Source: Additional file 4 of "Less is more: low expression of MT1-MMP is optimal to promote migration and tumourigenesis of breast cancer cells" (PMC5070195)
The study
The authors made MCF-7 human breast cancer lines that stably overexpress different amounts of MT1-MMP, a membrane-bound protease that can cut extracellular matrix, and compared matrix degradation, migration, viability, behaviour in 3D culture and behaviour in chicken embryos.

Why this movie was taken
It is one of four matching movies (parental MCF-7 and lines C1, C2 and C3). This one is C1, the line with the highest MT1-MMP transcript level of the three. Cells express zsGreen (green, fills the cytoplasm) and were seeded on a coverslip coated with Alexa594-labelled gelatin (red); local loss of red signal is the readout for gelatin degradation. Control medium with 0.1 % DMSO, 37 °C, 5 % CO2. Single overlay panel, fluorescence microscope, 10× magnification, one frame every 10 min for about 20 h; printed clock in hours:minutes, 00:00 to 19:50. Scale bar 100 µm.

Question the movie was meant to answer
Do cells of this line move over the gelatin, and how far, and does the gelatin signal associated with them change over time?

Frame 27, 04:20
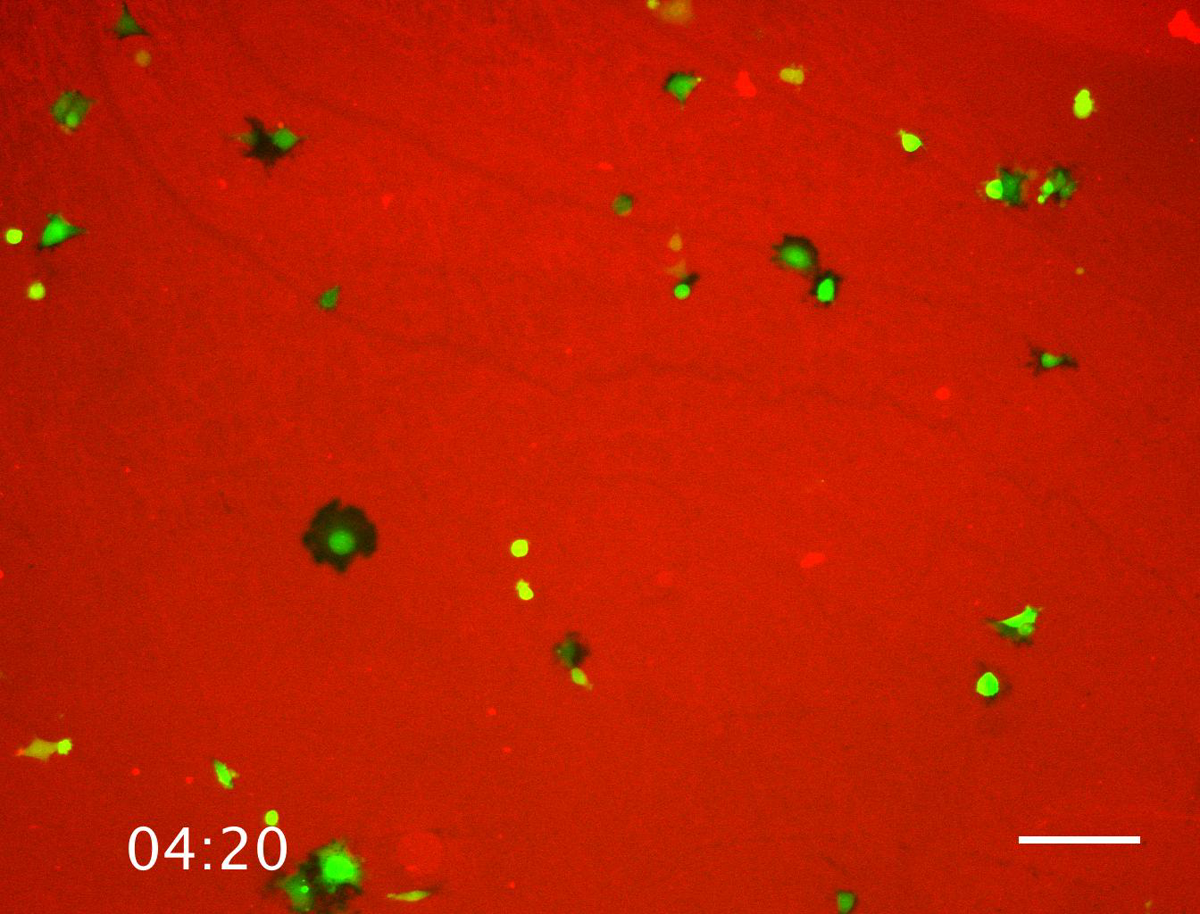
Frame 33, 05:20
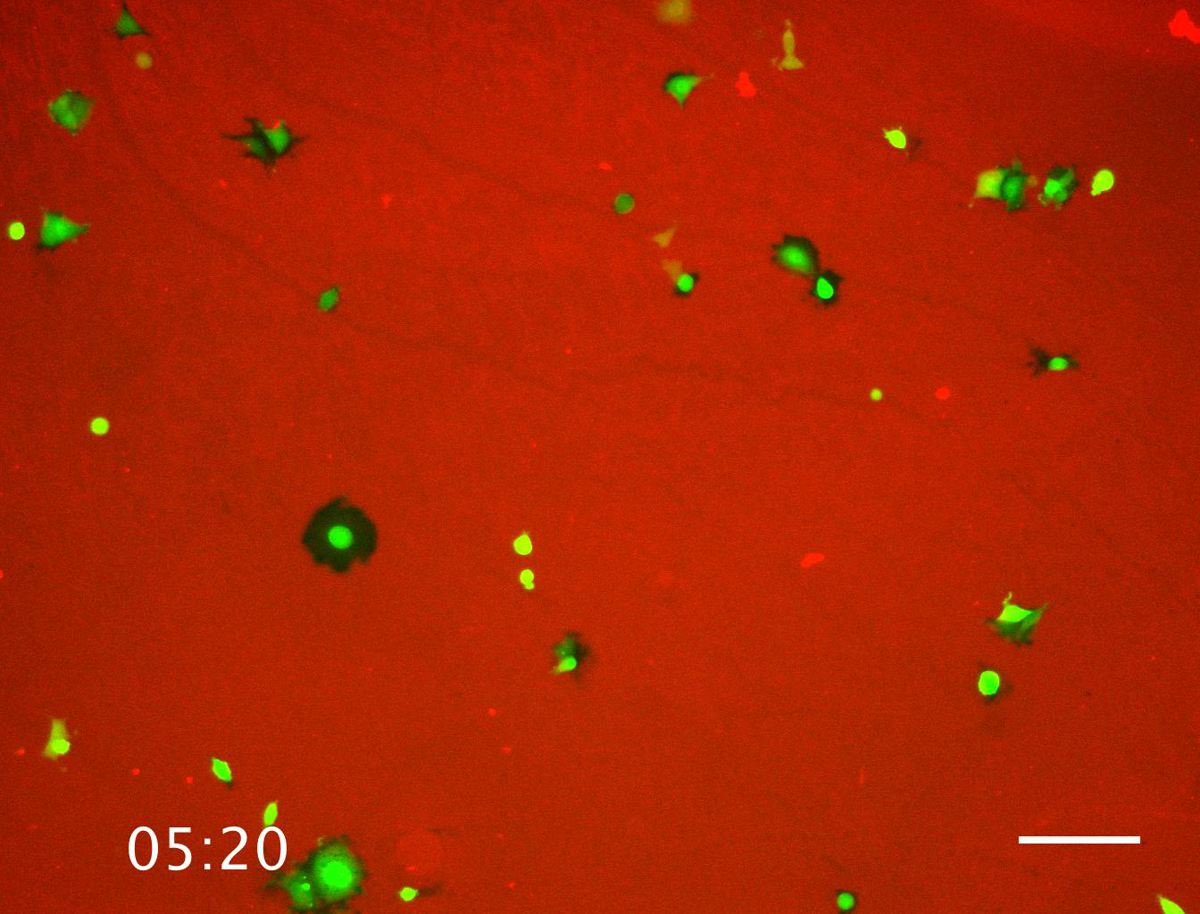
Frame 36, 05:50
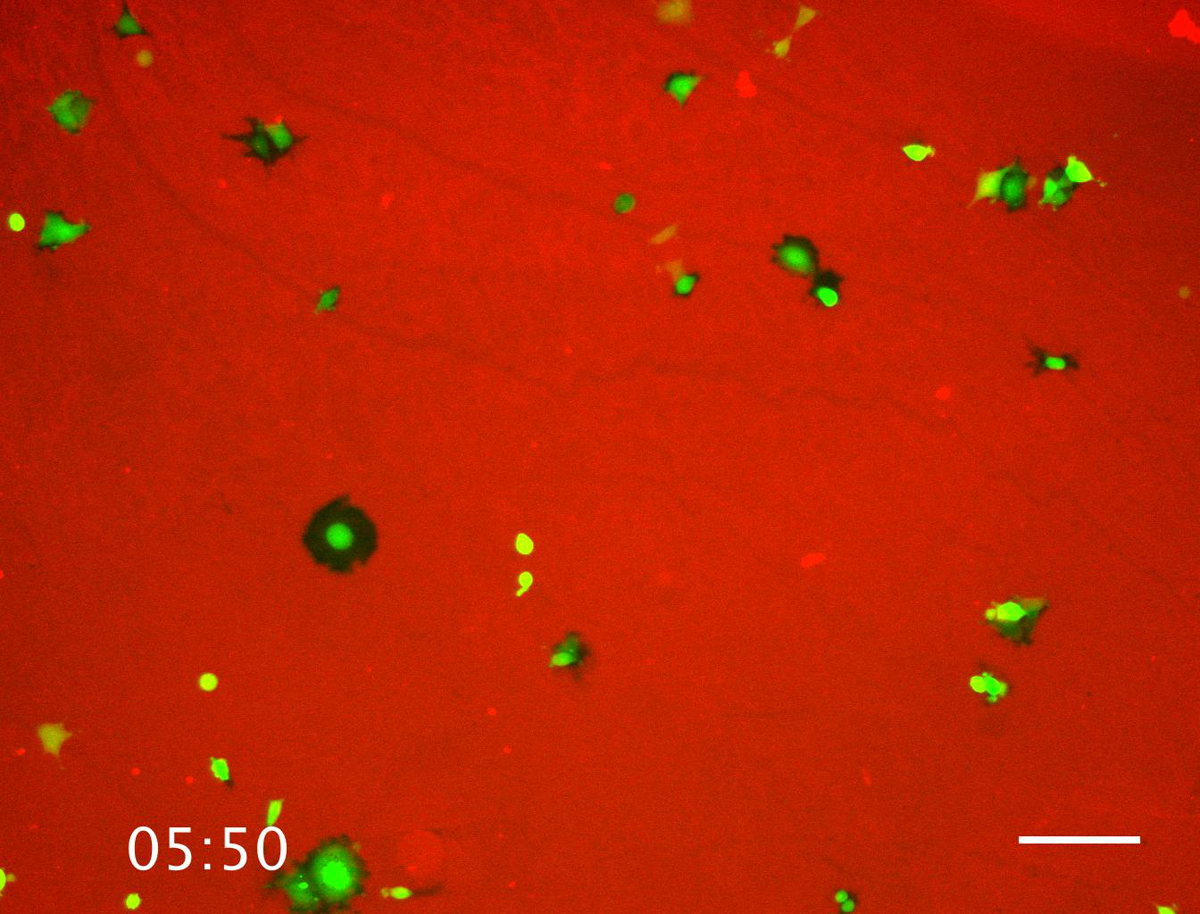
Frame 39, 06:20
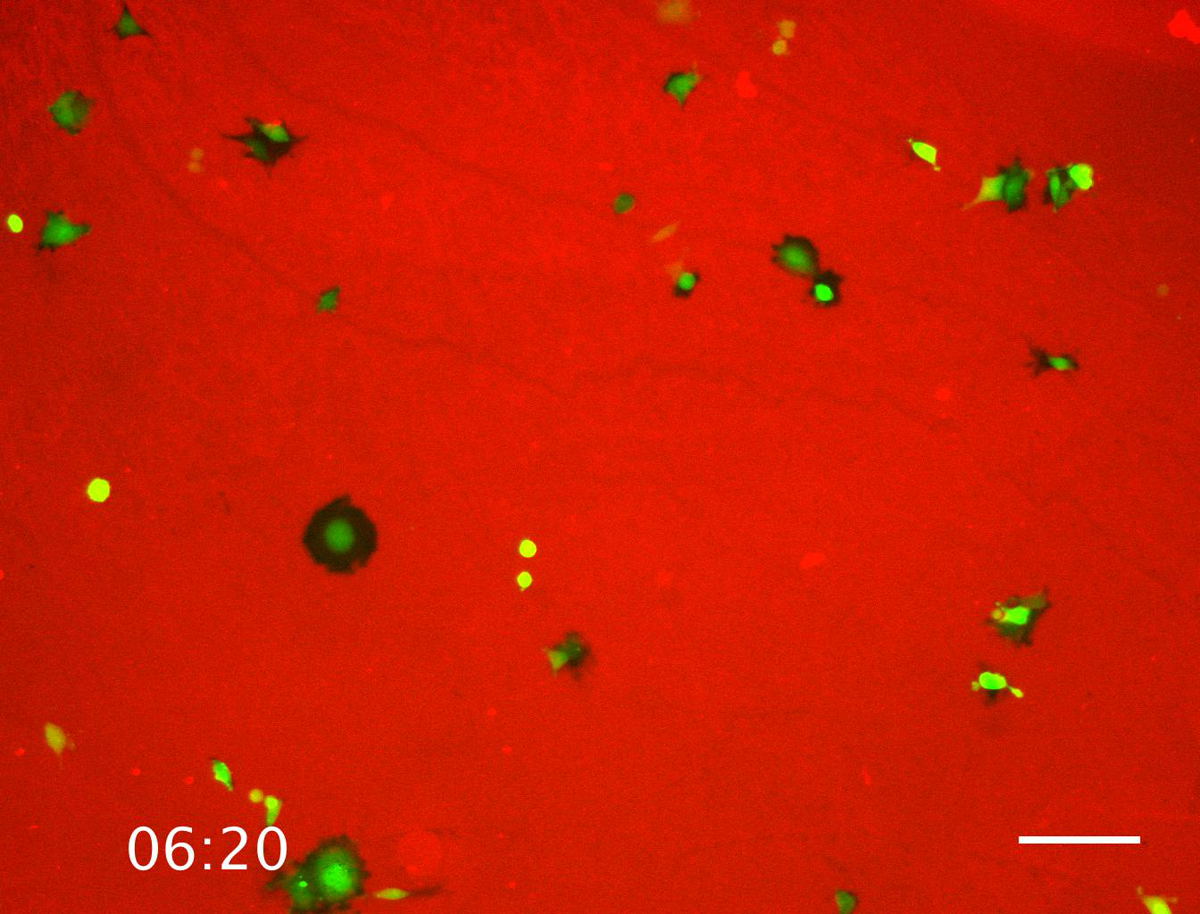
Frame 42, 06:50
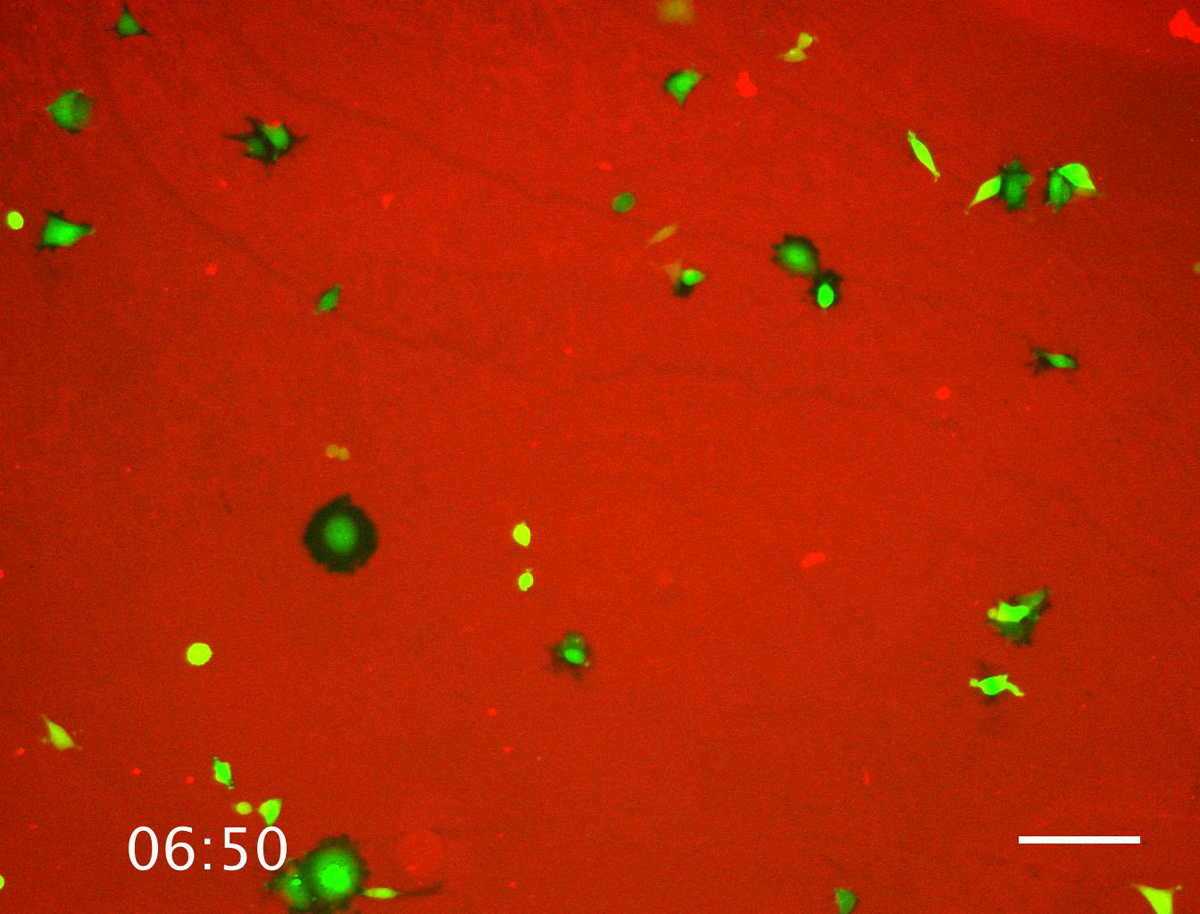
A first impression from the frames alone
Well-spread, shape-changing cells leave gelatin intact for up to 20 hours in a strongly degrading line. Seen: these cells extend corners, retract and shift repeatedly while gelatin signal persists beneath and behind them. Non-degraders include both bright and dim zsGreen cells, so brightness does not obviously predict activity, and spreading is not sufficient for loss. Inference: the line may be mixed at the level of surface MT1-MMP, activation or inhibition. Whether a cell can switch from one state to the other is not resolved; division offers a chance to test inheritance.

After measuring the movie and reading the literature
Two spread cells leave their gelatin intact
In a breast cancer line where most cells dissolve the gelatin under them, two of three cells picked out as exceptions crawled and changed shape without measurable gelatin loss, while the third was a slow dissolver; the paper already counts such non-dissolving cells.

The claim fails for one of the three named cells, and its proposed cause was not tested. What remains is that 2 of 3 cells in one C1 field spread and changed shape without clear gelatin loss.

I measured red signal under cells relative to nearby gelatin; cell-sized empty patches read 1.00, SD about 0.02. The dim triangular cell was tracked in all 120 frames and was spread for about 18 hours before rounding. Gelatin it covered for 8-13 hours ends at 0.99. The bright spindle was still round at frames 27 and 40, and its evidence covers mainly the last 11-12 hours. Its most-covered pixels end at 0.96, and the lowest value in its patch drifts to 0.92-0.93, so loss of a few per cent remains possible. The companion is a slow degrader: unchanged to about frame 25, clearly below noise by frame 41, about 0.75 later, with a dark tail outside the cell.

The same measurement detects fast degraders (0.31 by 100 minutes) and slow ones (0.56 after 60 covered frames). At frame 120, 23 of 28 objects in C1 and 12 of 28 in C2 are below 0.8, against 0 of 47 parental and 0 of 54 C3. Of 22 distinct C1 tracks lasting from frame 27 to the end, three stay at 0.9 or above, one of them round; ten further tracks broke, six with gelatin intact.

Loss is therefore graded in rate and start time in this field. Short dwell does not explain the triangle. Edge sharpness shows no defocus, but a small gap beneath the cell would be invisible. Displacement overlaps between degraders and non-degraders. Brightness predicts only weakly, with correlations of 0.29 in C1 and up to 0.45 in C2. Unequal functional MT1-MMP is the likeliest cause, but it is an inference; staining in the paper did not predict degradation either.

Inheritance has one case: a C2 division with both daughters on intact gelatin at frame 120, in a family that left a faint mark. That is not enough.

Fig. 6c already shows nearly 90 % of C1 cells degrading at 20 hours, leaving roughly 10 % that do not, and Fig. 3 agrees. A later preprint describes exclusive degrading and migratory states on gelatin and cell-cycle control. The addition here is three single-cell histories, two of persistence and one of late onset.

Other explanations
Probabilities are for the cause in the triangle and spindle and, with the 55 % above, add to 100 %.
1) Cell-cycle phase or a temporary migratory state, 20 %. For: both cells shift. Against: mobility overlaps; the bright three-cornered degrader reached 44 px maximum displacement, triangle 52, spindle 35. No cycle marker.
2) Poor ventral contact or a different plane, 15 %. Edge sharpness of triangle (0.208) and spindle (0.217, merged with companion) is within the degraders' range of about 0.09-0.31, so there is no sign of defocus; a sub-micrometre gap cannot be seen at 10x.
3) Too little dwell, 5 %. Against: spots covered 8-13 h are intact. But only fast degraders lose signal within 1-9 covered frames; the three-cornered cell is at 0.88 and the companion region at 0.97 after 9. Dwell may explain the upper movers (at most 37 frames).
4) Display, bleed-through or locally resistant gelatin, 5 %. Bright green degraders still read dark (0.24 at green 122) and degraders lie close by. Slight inflation of red under the very bright spindle is not excluded.
Inheritance (within the 55 %): in C2, 1 of 1 division examined gave two daughters with red at 1.00-1.01 at frame 120; against, the family left a faint dark mark, so the parent was not a clean non-degrader.

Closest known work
PMC5070195 (source, opened): same cells and readout, already gives the non-degrading fraction by complement. Left over: single-cell histories for three cells.
PMC13105138 (opened, targeted passages; 2026 preprint), nearest other paper: says that in 2D gelatin assays degrading (stationary) and migratory states are mutually exclusive in time and space, and that degradation depends on cell-cycle phase in 4T1 cells. Same: degrading and non-degrading cells in a culture. Differs: FUCCI/synchronised 4T1; here no switching back was shown, and mobility overlapped.
PMC10006204 (opened, targeted passages): inactive invadopodia on gelatin and invasion-migration transitions in melanoma, imaged live; sub-cellular scale.
PMC3667784 and PMC8445963 (abstracts in search only): MT1-MMP turnover and surface exposure matter for degradation. Leads only.

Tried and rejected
Nearest-neighbour tracking could not keep spindle and companion apart (the two tracks coincide at sampled times from frame 46), so fixed patches and dwell maps were used. Edge sharpness did not separate the classes. Displacement did not separate them cleanly. Brightness correlates weakly, in the direction of brighter cells having more red left. Threshold checks against specificity: 0.9 is crossed by up to 6 % of objects in parental and C3 at some times, and 3 % of C3 objects fell below 0.8 at frame 11, so counts near the threshold are approximate. The triangle rounds without dividing by frame 120, so it gives no inheritance test. Ten of 34 tracks broke.

